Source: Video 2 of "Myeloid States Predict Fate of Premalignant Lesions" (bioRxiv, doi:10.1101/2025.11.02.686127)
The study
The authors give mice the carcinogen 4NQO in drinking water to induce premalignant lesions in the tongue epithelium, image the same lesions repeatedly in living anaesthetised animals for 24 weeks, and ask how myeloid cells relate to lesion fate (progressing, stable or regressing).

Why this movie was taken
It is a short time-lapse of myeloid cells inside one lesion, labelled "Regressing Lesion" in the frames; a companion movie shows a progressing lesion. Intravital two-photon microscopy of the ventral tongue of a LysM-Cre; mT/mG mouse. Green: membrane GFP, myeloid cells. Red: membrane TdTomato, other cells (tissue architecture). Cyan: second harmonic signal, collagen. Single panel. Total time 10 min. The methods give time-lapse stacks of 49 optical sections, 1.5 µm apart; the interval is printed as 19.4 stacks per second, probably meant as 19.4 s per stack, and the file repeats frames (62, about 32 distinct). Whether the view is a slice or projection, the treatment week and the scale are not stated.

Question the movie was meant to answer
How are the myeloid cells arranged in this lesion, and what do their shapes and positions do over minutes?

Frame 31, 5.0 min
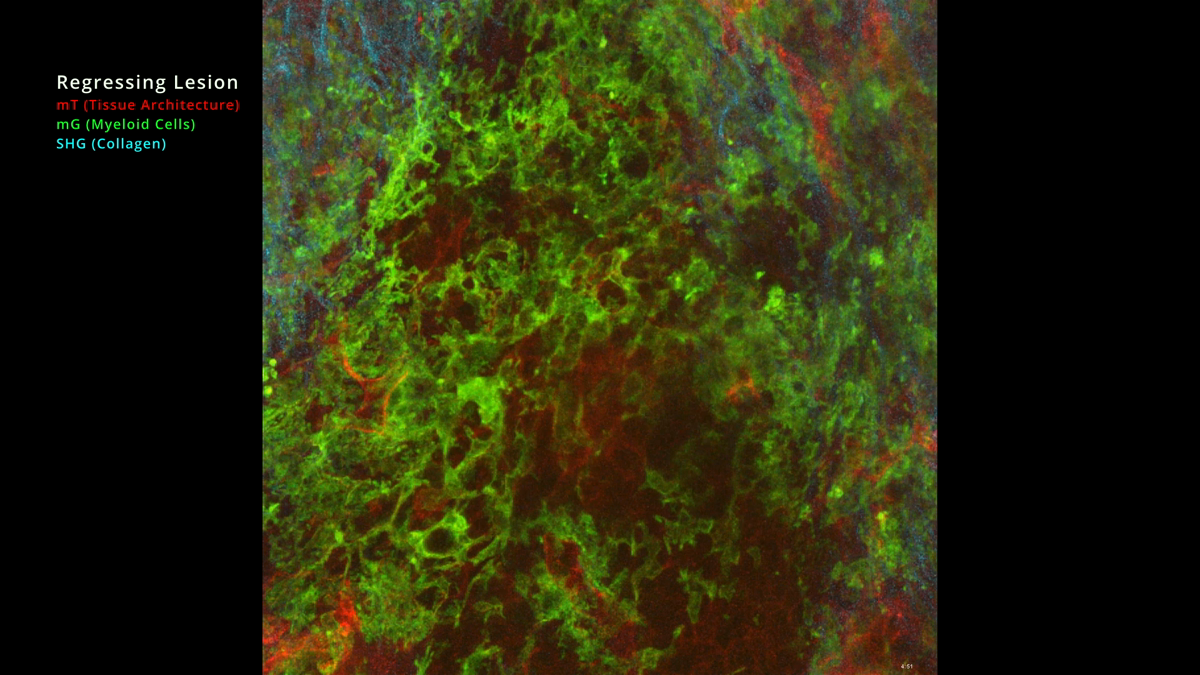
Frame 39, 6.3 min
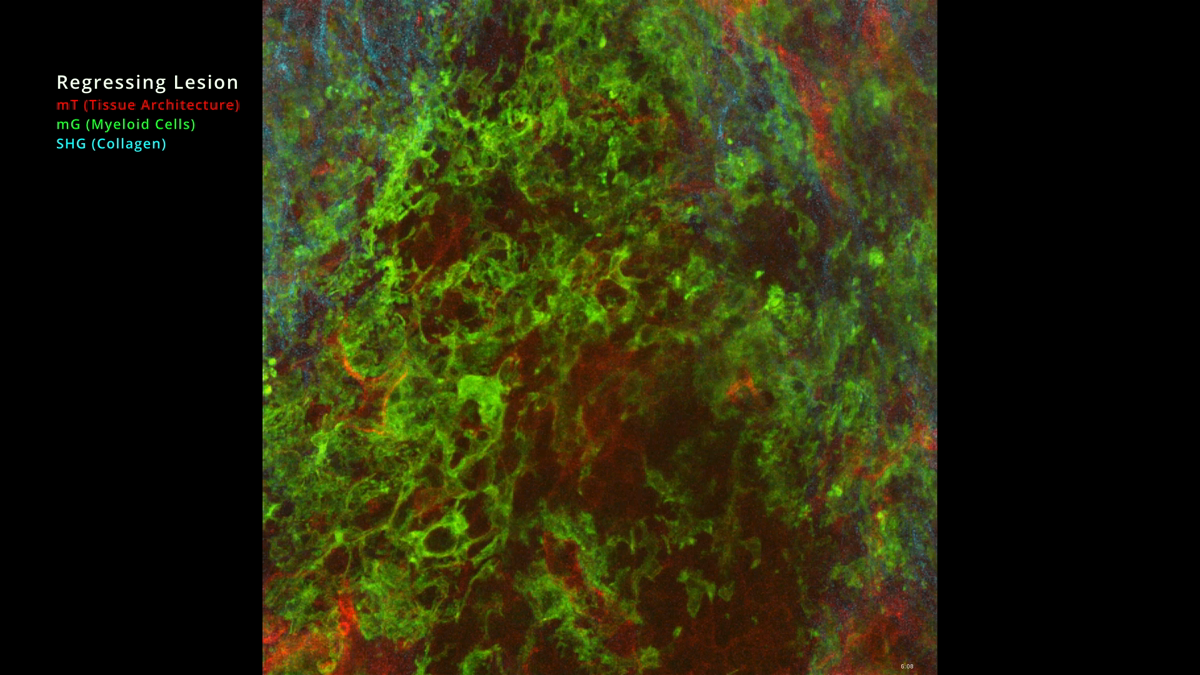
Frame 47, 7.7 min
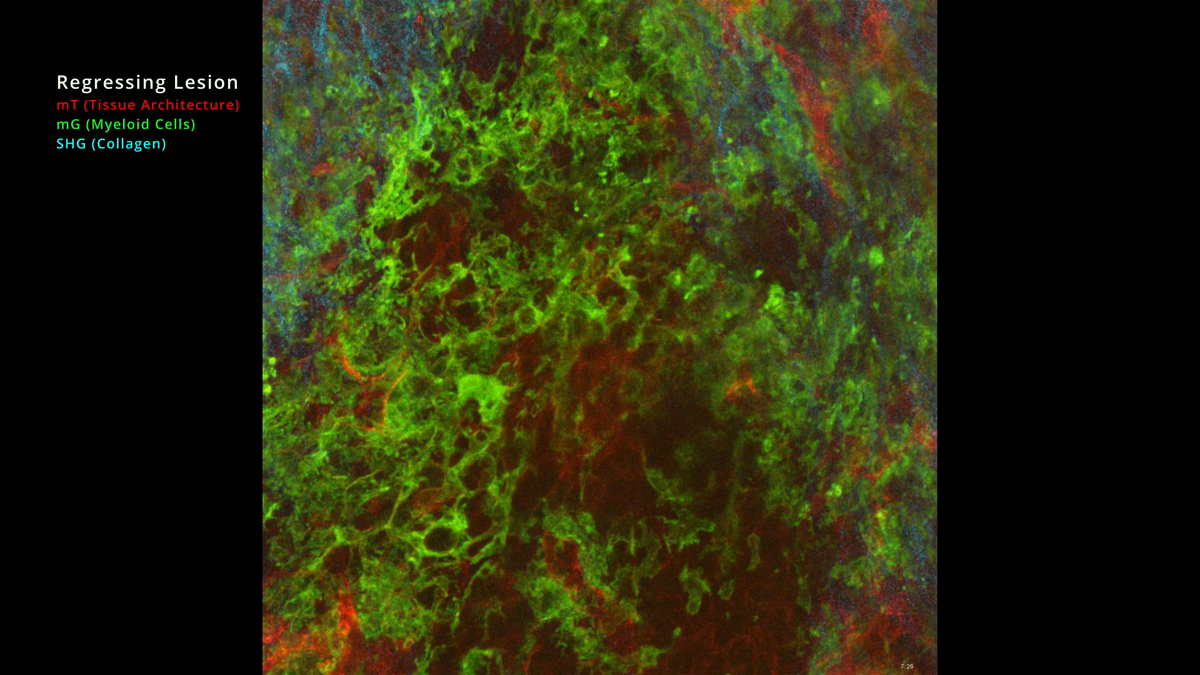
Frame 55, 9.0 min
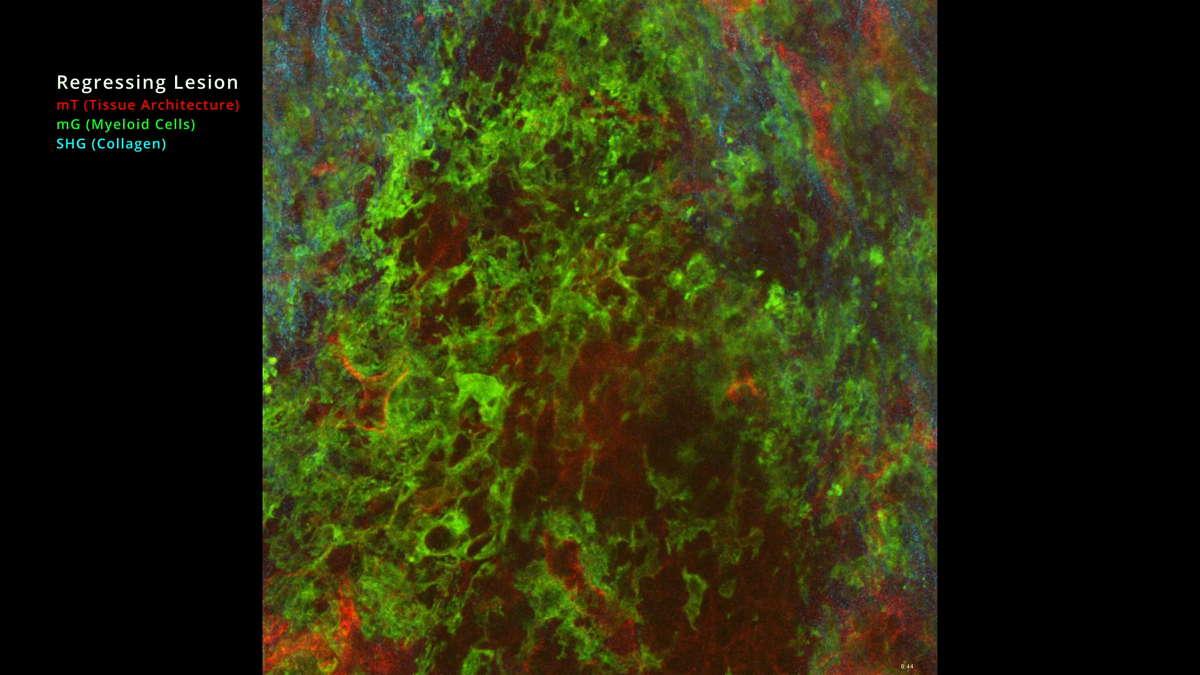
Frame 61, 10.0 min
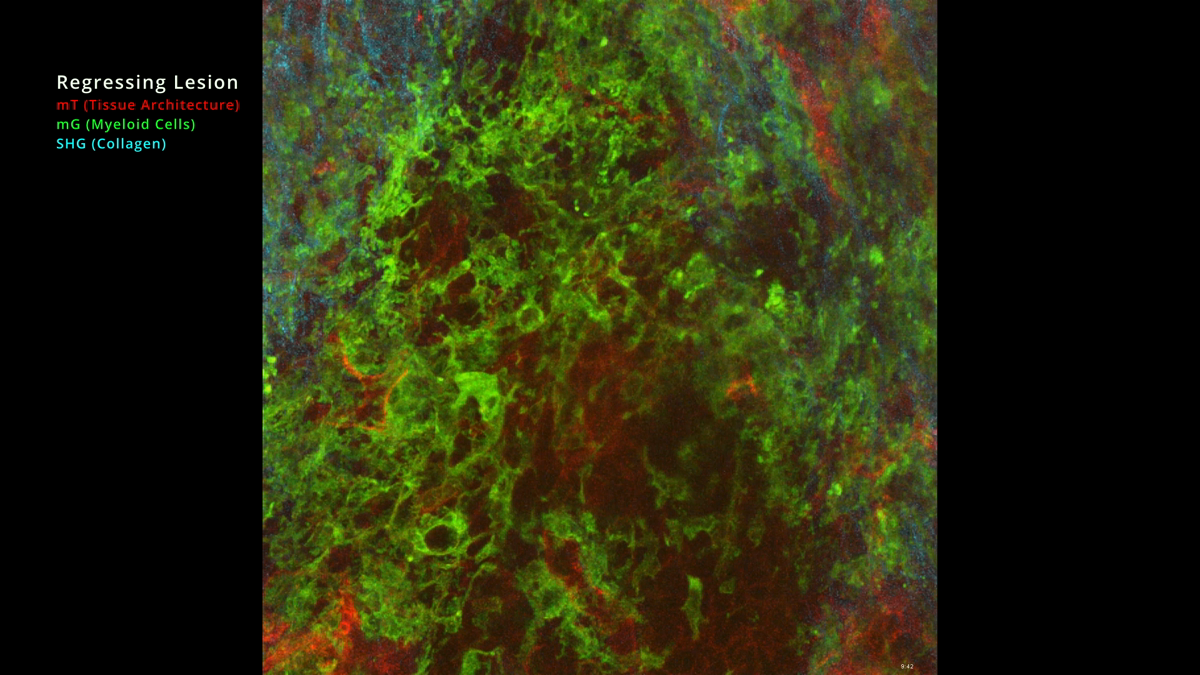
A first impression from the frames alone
A cell-sized round ring of GFP membrane assembles within about two minutes and then stays. Seen: GFP membrane bends into a crescent from about 5:10, closes into a smooth circle by about 7:07 and persists to the end, with a dim interior and no cell arriving from elsewhere. Known: membrane GFP outlines a rounded cell as a ring, and a process wrapping a neighbour gives the same picture. Inference: it could be a network cell rounding up (before division, death or detachment), a process enclosing an unlabelled cell, or a very large vacuole. In a resident network, rounding in place could reflect local proliferation or death, while enclosure could be the start of clearance. The ring outlasts the 7:45 focus dip, so a momentary depth shift does not fully explain it, but the top of a rounded object entering the plane remains possible.

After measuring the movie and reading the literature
A pocket in the immune-cell mesh rounds up
In a shrinking precancerous spot on a mouse tongue, one cell-sized dark pocket in the immune-cell mesh, already traceable at the start of a 10-minute film, ends as a sharp circle, but one film cannot show whether a cell was wrapped, a cell rounded up, or the object tilted or moved into view.

What cannot be tested comes first: without the depth stack, a nuclear or death marker, or a longer film, the cause of this event is unknown, and it is a single event (1 ring, 1 of 2 movies; ring formation was not tracked in the other).

The confluent myeloid infiltrate in this regressing lesion forms a mesh of GFP membrane with many dark pockets. The first reader reported a cell-sized ring assembling within about two minutes. The ring is real: in the last nine distinct images a rounded outline with a dim interior lies at about (527,316). Contrast along its weakest quarter averages 11 grey levels in frames 1-21, 18 in 23-43 and 35 in 45-61, and 9 of 9 late values exceed 11 of 11 early ones, though narrowly.

Its history differs from the report. A dark, GFP-bordered space links from the first image to the final ring in 30 of 31 images. Its median axis ratio goes from 0.64 to 0.85. The change is not smooth: the rim is fairly complete at frames 23-29, weakens at 31-35, then closes from about frame 45. Nor is it stationary, moving about 13 pixels relative to its surroundings while a bright patch on its right withdraws.

Whole-field focus is an unlikely cause. Collagen signal at the start matches the end, although only the end has a ring, and the ring survives a dip at frames 49-51. Local tilt, or a rounded object entering the plane, remains possible because tissue similarity drifts slowly.

Nor is the change exceptional. Ranked by gain in rim contrast, it is fifth of 48 traced pockets, and other rings are lost.

I lean, at about 40%, towards neighbouring processes bordering an unlabelled cell or space. Several measurements do not favour this: the lumen shows no red excess, its GFP is twice that of nearby epithelium and rises slightly, and the object moves. One GFP-positive cell rounding or crawling is nearly as likely. Size does not settle it, since 5 of 27 ring detections in Video 1 are as large.

The preprint describes foamy confluent cells with endocytosed TdTomato and shows this in stills; I found no minute-scale enclosure in the passages and figures examined. Envelopment of epithelial corpses by cups about 10 um across is known in fly embryos. If this is enclosure, only the setting is new. The original stack would show a sphere, cup or tube, and whether it was already round at another depth.

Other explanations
1. One GFP-positive cell rounds up or crawls, the dim interior being its nucleus and cytoplasm (about 30%). For: smooth rim, own movement, raised interior GFP, withdrawal of the bright patch on its right. Against: no furrow, blebs or fragments by the end. Size is weak evidence only: in Video 1, 16 of 27 detected rings have radius 6-7 px but 5 of 27 are 10 px or larger (equal scale assumed).
2. A rounded object moves or tilts locally into the plane (about 25%). For: own movement, tissue creep, slowly changing tissue similarity, no stack. Against: start and end second harmonic levels match, ring survives a dip, position can be linked throughout.
3. Giant vacuole in a foamy cell (about 5%). For: the paper calls these cells foamy. Against: the Fig. S3C insets show puncta and compartments much smaller.
Noise, repeated frames or compression as the whole explanation: rejected, ring present in 9 of 9 late distinct images.

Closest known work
Nearest, opened: PMC7262594, fly embryo macrophages envelop epithelial corpses in large phagocytic cups, often about 10 um across. Same: rounded envelopment on a similar scale. Differs: fly, marked corpses, migrating macrophages, proven uptake. Left as new: only the setting, one rounding pocket in a mouse premalignant lesion, with uptake unproven.
Source preprint (opened): same movie; phagocytic, foamy cells shown as stills.
PMC10110399 (opened): Langerhans cells of adult zebrafish epidermis engulf axon debris; small debris after injury, in fish.
PMC12154774 (opened): intravital imaging of mouse Langerhans cell activation; spacing and recruitment, no enclosure in the passages read.
PMC10952863 (search text only): review, uptake is fast and hard to catch in vivo.

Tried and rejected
Two-minute assembly from open membrane: not supported, the pocket links to frame 1 in 30 of 31 images. Rounding in place: not supported, about 13 px own movement. Whole-field focus shift: disfavoured, not excluded locally. Red cargo: none detected in the merged display. Unique event: rejected, 4 of 48 pockets gain more rim contrast and others lose it. Pocket growth: not claimed, area too noisy. Axis ratio: 0 of 9 comparison pockets rose as much (next +0.10 against +0.21), but the masks are noisy. My first crop was misplaced.

